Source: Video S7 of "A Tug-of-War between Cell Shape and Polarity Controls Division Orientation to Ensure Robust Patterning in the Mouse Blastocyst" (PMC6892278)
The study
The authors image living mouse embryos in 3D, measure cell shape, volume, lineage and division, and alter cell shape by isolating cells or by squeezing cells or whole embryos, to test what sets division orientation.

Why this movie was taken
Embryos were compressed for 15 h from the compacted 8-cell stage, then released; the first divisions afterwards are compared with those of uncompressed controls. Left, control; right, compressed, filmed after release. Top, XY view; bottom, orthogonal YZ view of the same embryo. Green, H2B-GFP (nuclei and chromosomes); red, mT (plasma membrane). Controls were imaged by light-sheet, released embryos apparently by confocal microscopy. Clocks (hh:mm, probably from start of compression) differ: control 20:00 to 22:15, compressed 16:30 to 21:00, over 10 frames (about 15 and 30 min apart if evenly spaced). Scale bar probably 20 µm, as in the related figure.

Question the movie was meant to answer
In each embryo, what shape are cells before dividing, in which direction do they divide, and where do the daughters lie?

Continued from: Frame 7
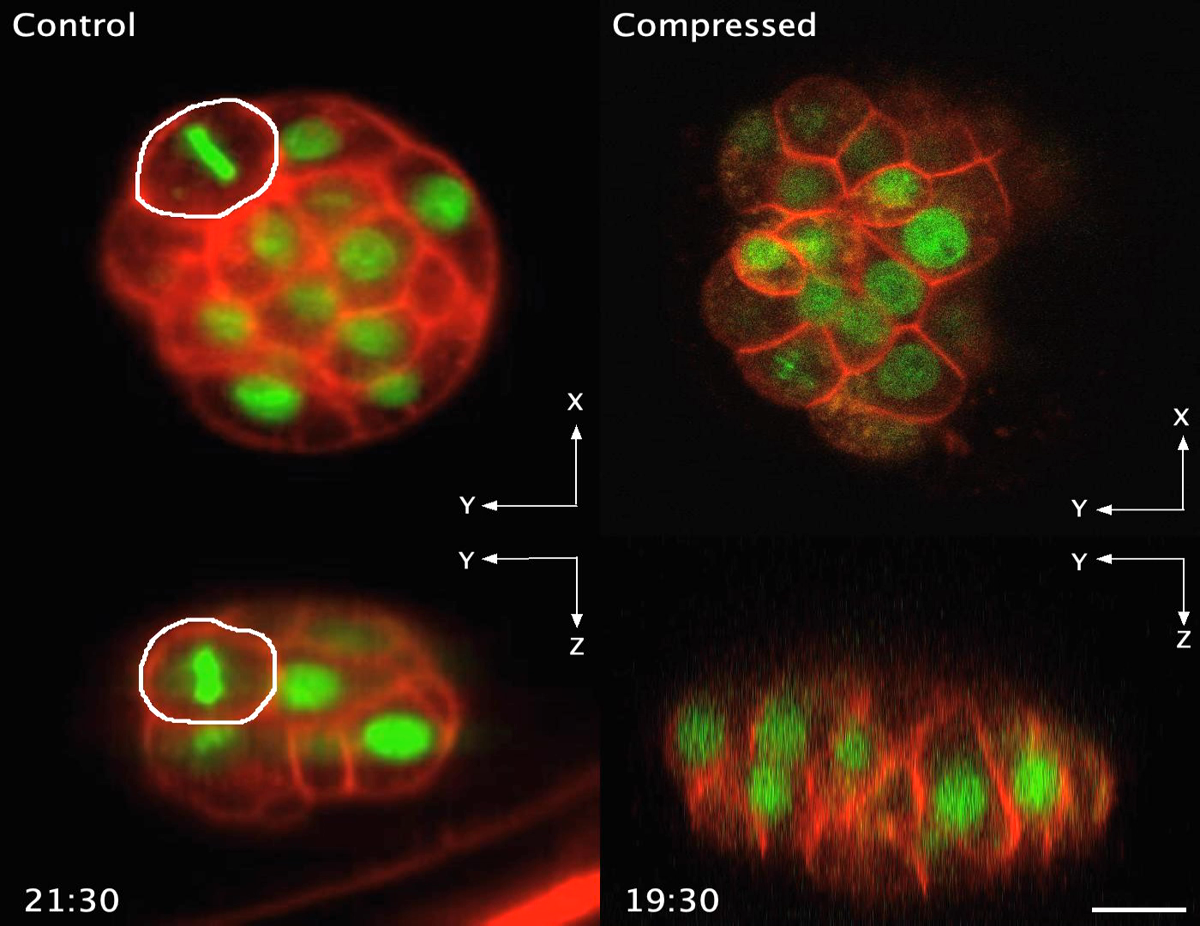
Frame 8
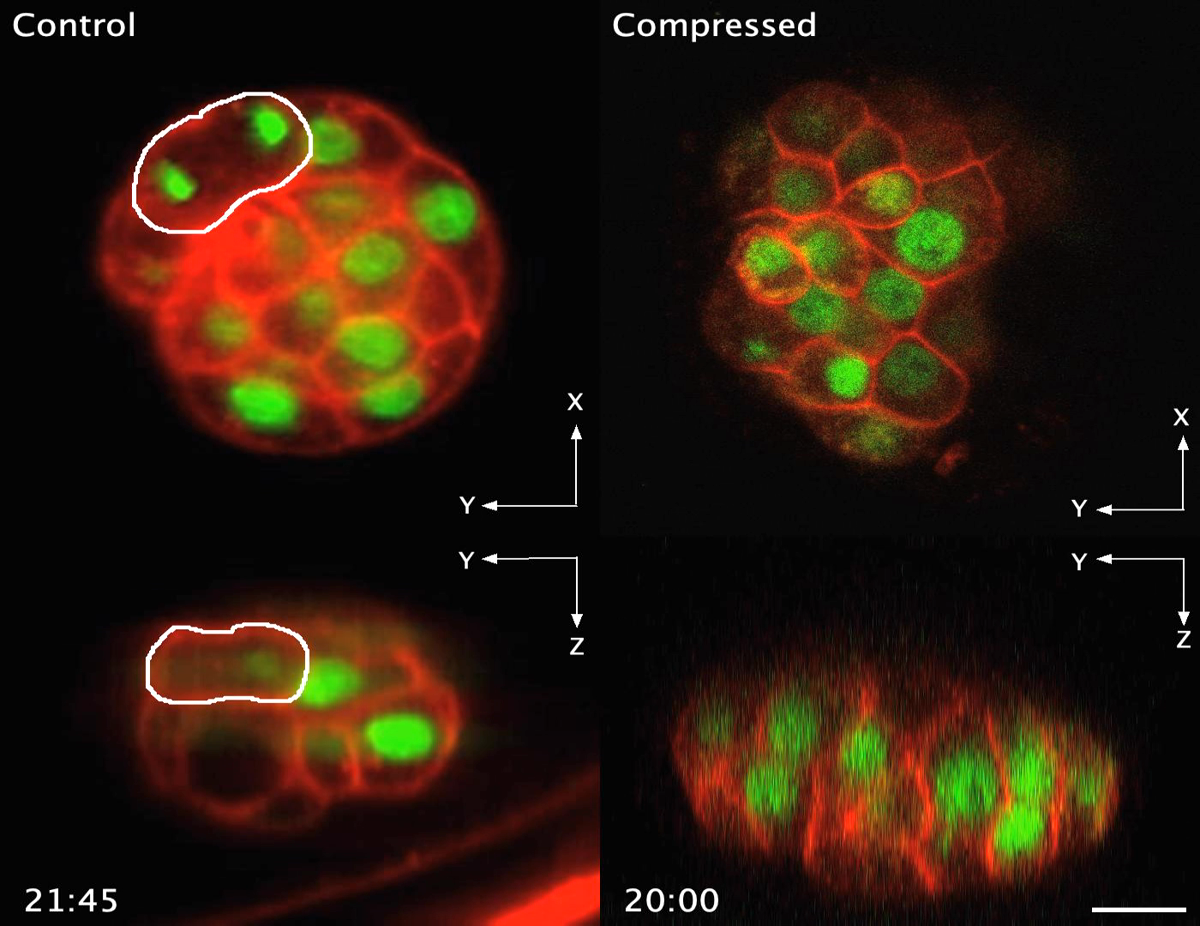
The control cell has passed the spindle checkpoint and gone through anaphase within these 15 minutes, after about an hour of visible chromosome alignment. Its sister chromatid sets now lie near opposite ends of the cell, about 23 µm apart and along the line set by the turned plate at 21:30. Both are clear in one XY plane, so the axis runs mostly in XY and along the embryo surface. The cell has stretched along this axis, probably as the spindle lengthened, and its shallow waist fits an early cytokinetic furrow. Both halves still face outside, favouring two outer daughters. The spindle turn before anaphase therefore mattered: the earlier plate predicted another axis. In YZ, a rounded cavity has opened beneath the cell, where another nucleus had faded; fluid may be returning, or the cavity may have shifted into this section.

In the released embryo, a compact, bright nucleus now lies where the marginal mitotic cell stood, with a smaller ragged one across a membrane, on the side of the neighbour whose nucleus had left the plane. They could be sisters of one division in XY, or single sets from two cells whose partners lie above or below. The axis is therefore open. In YZ, a second compact nucleus has appeared beneath another near one end of the slab. It could reflect another Z division or a neighbour entering the section.

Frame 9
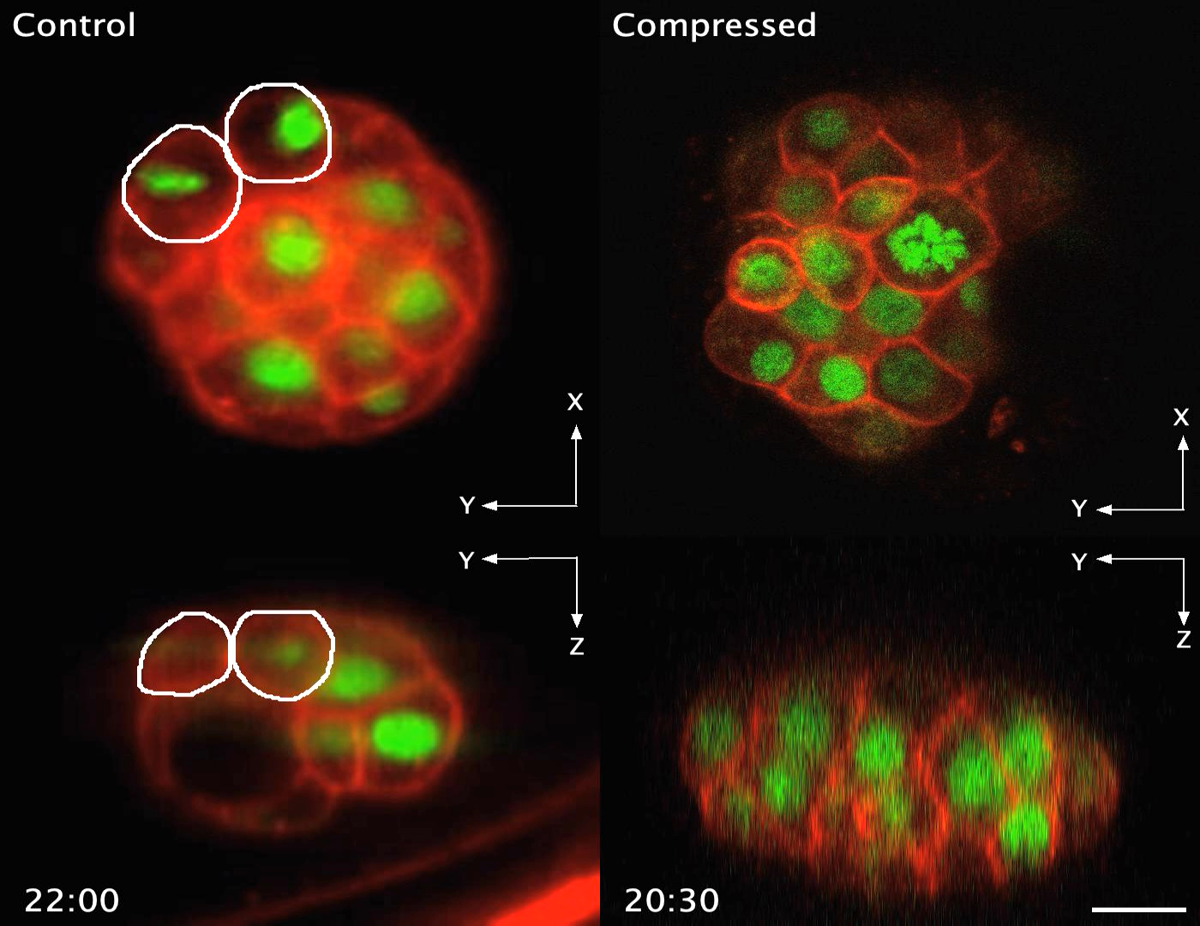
In the control, the outer cell has completed its division along the embryo surface. The furrow only hinted at 15 minutes ago has cut through, and two rounded daughters sit side by side in both XY and YZ, touching over a narrow contact, both on the outside and neither displaced inward. Their chromatin is still compact, a bar in one and a rounder mass in the other, so they are probably in telophase. They should flatten as they re-enter the epithelium. The blastocoel below them looks a little rounder and more open in YZ, perhaps refilling.

In the released embryo, the two marginal nuclei are now rounder and more alike in size, the smaller having enlarged. Both are rebuilding interphase nuclei after mitosis, but they lie in separate outlines that match the earlier two neighbours, so whether they are sisters remains uncertain. A nearby large cell has entered mitosis within this half hour: its chromosomes form a rosette in XY, typical of prometaphase or metaphase seen down the spindle. That suggests a Z-directed spindle. The YZ section probably misses this cell, so the lack of a band there says little, and the control showed that such an axis can still turn.

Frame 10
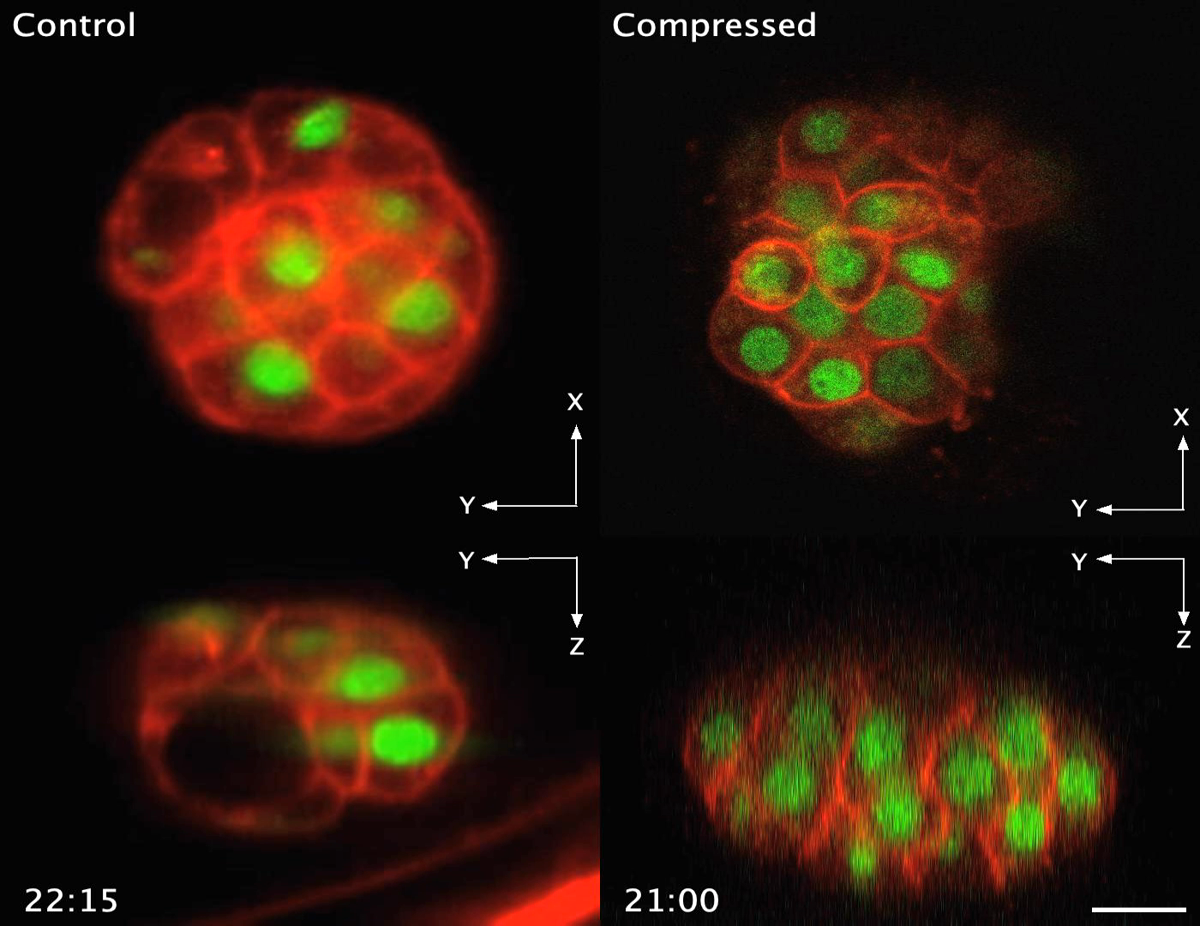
In the control, the two daughters are spreading back into the outer epithelium. They have lost their rounded outlines and share a longer border. One nucleus is flattening near the surface; the other has left the XY plane, and a faint nucleus over the cavity in YZ is probably it. In YZ the blastocoel has gained nearly 40% in area since 22:00 and is smoother-walled, supporting the refilling suggested then, probably as ion-driven fluid entry exceeds leakage.

In the released embryo, the rosette-bearing cell has probably divided: its large round outline has gone, leaving a smaller profile with one compact, bright nucleus. A sister outside this plane would fit a Z component, but I cannot identify one, so the axis stays unresolved. The slab is becoming layered. In YZ about nine or ten nuclei now sit in two or more tiers, where about six lay in an almost single row at 16:30, and the slab has thickened from about 40 to 45 µm. Divisions along Z would help produce this, though moving cells and sections could contribute. No obvious cavity has formed in these planes.

The outlined pair fits shape-guided division: the tall released cell split along Z, whereas the control cell divided along the surface after its spindle turned. The first released cell seen in mitosis left its daughters side by side in XY, so Z was not the axis of every division.

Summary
Outer cells of the early embryo enclose inner cells, polarise and pump fluid into the blastocoel. How each outer cell orients its spindle influences where its daughters lie. The control was already a small blastocyst at 20:00. One thin outer cell beside the cavity entered mitosis by 20:30 and rounded up. Its spindle tipped slowly away from Z, from about 15° at 20:30 to 27° at 21:00 and 45° at 21:15, then swung to about 85° by 21:30. Its chromosomes separated by 21:45, and two outer daughters sat side by side at 22:00. They were re-entering the epithelium at 22:15. The blastocoel appeared to shrink, then widen again.

The released embryo remained a slab with no obvious cavity in these planes, but it thickened from about 40 to 45 µm and its nuclei went from nearly one row to two or more tiers. Its outlined cell was tall along Z in interphase (17:30), had aligned its chromosomes by 18:30 and left daughters stacked along Z by 19:00. Other cells divided too. The one already mitotic at 16:30 probably divided with a large XY component. Mitoses at the margin around 19:00 to 20:00, and a later one by 21:00, could not be oriented.

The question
Partly answered. The control cell was thin and spread along the surface at 20:00, was already mitotic but still about 1.7 times longer than wide in XY when outlined at 20:30, and divided along the surface, mostly in XY, leaving two outer daughters (21:45 to 22:15). The released cell was compact in XY and about 1.9 times taller than wide in YZ (17:30), and divided along Z, leaving one daughter above the other (18:30 to 19:00). Both fit division along the long axis of the pre-mitotic cell. The control's interphase shape is poorly seen, axial blur exaggerates height in the released embryo, and its anaphase fell between frames. With one outlined cell per embryo, stage and imaging differing, the movie illustrates the rule but cannot prove it. Whether the stacked daughters lie inside or outside is unresolved.

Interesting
1. The control spindle turned through metaphase, slowly at first and mostly in the last 30 minutes, as the cell was rounding or already round. In cultured cells, LGN left at the poles of the former long axis can rotate the spindle toward that axis even after rounding (PMC7521479); cortical cues may do the same here. I am fairly confident of the turn, less of its cause, since the cell also shifted. Fast 3D imaging of spindle poles, with dynein, NuMA or LGN disrupted, would test this.

2. The control blastocoel shrank as the outer cell entered mitosis and widened after it divided. The rounding cell may have intruded, or its junctions may have leaked. The embryo's outline in XY stayed within about 3% from 20:00 to 21:15, which argues against a large collapse. Confidence is low, because the XY section moves several micrometres with the cell after 21:15. Segmented cavity volume and a fluorescent tracer, compared across many divisions, would separate these.

3. The released embryo had no obvious cavity at 21:00, although the control had one by 20:00. Compression need not be the reason: in the study's companion movie of a released embryo (mmc7), a cavity is visible by about 18:00 and grows into a large blastocoel. Variation between embryos, a cavity outside these planes, slower development or damage is possible. Confidence is moderate for the absence and low for the cause. Cell counts, polarity and ZO-1 staining, and longer imaging of controls and released embryos on one microscope would help.

